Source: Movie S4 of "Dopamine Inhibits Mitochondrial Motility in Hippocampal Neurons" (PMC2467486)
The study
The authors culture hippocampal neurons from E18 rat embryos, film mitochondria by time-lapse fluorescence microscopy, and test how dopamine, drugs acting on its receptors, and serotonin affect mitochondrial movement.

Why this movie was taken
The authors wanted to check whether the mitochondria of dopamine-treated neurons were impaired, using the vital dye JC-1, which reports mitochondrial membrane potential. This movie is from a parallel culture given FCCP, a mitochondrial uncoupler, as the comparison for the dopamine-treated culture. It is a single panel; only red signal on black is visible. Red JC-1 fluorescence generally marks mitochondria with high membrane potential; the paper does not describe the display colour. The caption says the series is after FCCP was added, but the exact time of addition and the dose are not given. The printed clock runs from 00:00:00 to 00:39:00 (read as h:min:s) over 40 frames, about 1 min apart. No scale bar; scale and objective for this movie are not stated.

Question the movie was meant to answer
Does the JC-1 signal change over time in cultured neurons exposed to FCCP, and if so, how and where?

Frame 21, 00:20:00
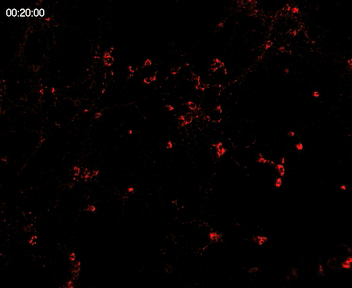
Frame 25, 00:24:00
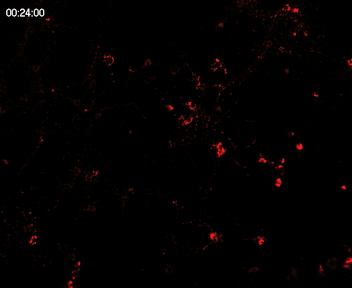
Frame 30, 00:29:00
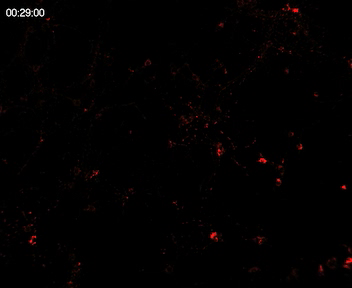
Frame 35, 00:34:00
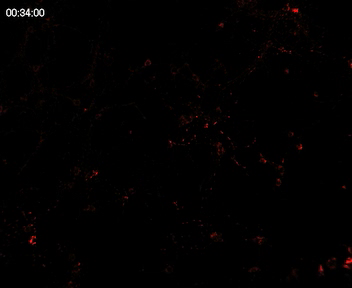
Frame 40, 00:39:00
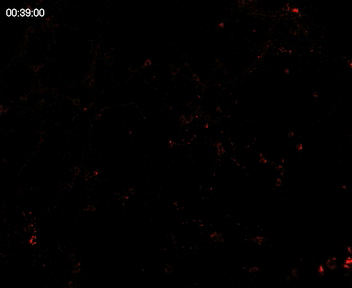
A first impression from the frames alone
Neurite mitochondria gain JC-1 aggregates while adjacent somata collapse, then fail later themselves. Seen: beaded puncta in these neurites are dim or undetectable early, stand out from about 22 min, are brightest at about 33-36 min when the neighbouring somata are already dark, and fade by 39 min. Established: JC-1 aggregates form where potential and dye concentration are high, and a dye released by one compartment can be taken up by another that is still polarised. Inference: neurite mitochondria may outlast somatic ones here because of local glycolysis or lower ATP demand, or may collect dye released by the somata. In simple uncoupling the signal would be expected only to fall. Slow focus drift toward the neurites is the main rival.

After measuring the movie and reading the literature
A few neurite mitochondria brighten before fading under uncoupler
In one field of neurons given an uncoupling drug, about ten mitochondria-like beads along thin central neurites gained red JC-1 signal while the cell bodies beside them went dark, but most neurite beads in the field simply faded.

FCCP should strip hippocampal mitochondria of the potential that holds red JC-1 in place. The field does dim, from a mean of 5.2 to 1.4. Against that trend, ten of eleven late-bright beads on one or two thin central neurites were flat for about 16 minutes, rose about fourfold to frame 36, and in seven of ten then fell below half by frames 38-40, after the neighbouring cluster and large soma had halved at frames 29-30. Whole-path profiles show the same rise. Spot width did not shrink while flux grew in nine of ten, and the residue of collapsed cells did not brighten, which argues against focus and display gain. A focus change is not fully excluded.

The limits matter. No second FCCP field, green channel or load-independent potential probe exists here, so cause cannot be tested. The beads were picked because they were bright late. Picking beads early in the same region, only 2 of 20 gained 1.5-fold. Across the field, neurite puncta were lost no later than somata: median frame 22 of 210 puncta against 23.5 of 34 somata, and 84 of 207 were lost before their nearest soma against 62 that outlasted it. Some soma-like objects gain late too.

The best-supported reading is a staggered collapse in which a minority of late survivors load more dye before failing. In neurites, 11 of 37 puncta lasting past frame 30 gained 1.5-fold, against 4 of 44 lost at frames 24-30 (p=0.02); in the dopamine JC-1 movie the figures were 4 of 34 and 2 of 37. The difference from the first of these is not significant (p=0.08), lasting and gaining are not independent, and 26 of 37 survivors did not gain this much. The red lost by the field greatly exceeds the gain, so released dye would be enough, but nobody sees dye move. The rise began while the large soma was still bright, so that soma was not its first source. Local preservation of potential and slow dye loading remain live rivals. Whether these are axons, and whose, is unknown.

The paper reports only that JC-1 was extinguished; no figure legend mentions it, and Figures 2, 3 and the g009 file, opened, do not show it. The nearest work opened, with TMRM in the same cell type, already has dye moving between compartments, and red JC-1 is known to follow dye load. What is left is a small, single-field case and a caution about reading JC-1. Red and green channels, z-stacks and low-dose TMRM would decide it.

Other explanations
1. Potential truly higher or better kept in these neurites (for example one axon with local glycolysis): about 0.17. For: coherent along a path, while other survivors do not gain. Against: red JC-1 cannot separate potential from dye load; neurites in general do not outlast somata. 2. Slow JC-1 loading or equilibration, independent of soma loss: about 0.17. For: several somata rise in frames 1-15; mild gains occur in S3 too (14 of 34 surviving neurite puncta at least 1.2x in frames 1-40). Against: central puncta are flat to frame 16, then accelerate. 3. Focus change or local lift as cells round up: about 0.1. For: high-NA widefield in the general Methods, no z-stack; some early central beads vanish as others appear; core fraction rises in 8 of 10. Against: fitted width narrows clearly in 1 of 10 while flux rises in 9 of 10; half-rise spread over frames 25-32. 4. Display gain, codec or glare: about 0.03. Against: residue of collapsed cells declines. 5. Mitochondria shortening, or moving into place: about 0.03. Against: most kymograph beads are stationary and flux rises at unchanged width; (125,206) is less clear.

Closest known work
Nearest opened: PMC3587568 (passages), cultured rat hippocampal neurons with micromolar TMRM: FCCP gives loss in mitochondria with a rise in adjacent cytosol; spontaneous late rises are put down to dye moving between compartments. Same: cell type, cationic dye, late rise from dye movement. Differs: cytosolic TMRM unquenching, not JC-1 red in neurite mitochondria. PMC6073605 (passages), L1210 cells: red JC-1 depends on dye supply as well as potential. Same: the confound; differs: P-gp efflux, no time order. PMC10779238 (passages): CCCP on rat hippocampal neurons, gradual TMRM loss; no soma-neurite order in passages read. PMC8816743 (passages): local photo-uncoupling lowers TMRM only in the lit region; no gain reported. PMC3950152 (search opening only): all-or-nothing depolarisation in liver. Left as new: only the transient JC-1 gain of about ten neurite puncta in one field.

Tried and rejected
Neurites outlasting somata in general: rejected (62 of 207 outlast, 84 lost earlier). Gain as a property of all central neurite beads: rejected (2 of 20 early-chosen). Gain limited to neurites: rejected, lower-right (17 to 97) and lower-left objects gain. My earlier wording that many late survivors gain first: narrowed, since only 11 of 37 neurite puncta and 1 of 6 somata lasting past frame 30 gained 1.5x. Display gain, drift, repeated frames, codec step: rejected. Simple late-gainer fraction (>1.5x) barely separates S4 (24/116) from S3 (9/67). Early soma gain weakly predicts later loss (rho 0.34, p about 0.05), suggestive only. Ten searches found no report of neurite JC-1 gain during uncoupling; coverage is titles and abstracts of open papers.

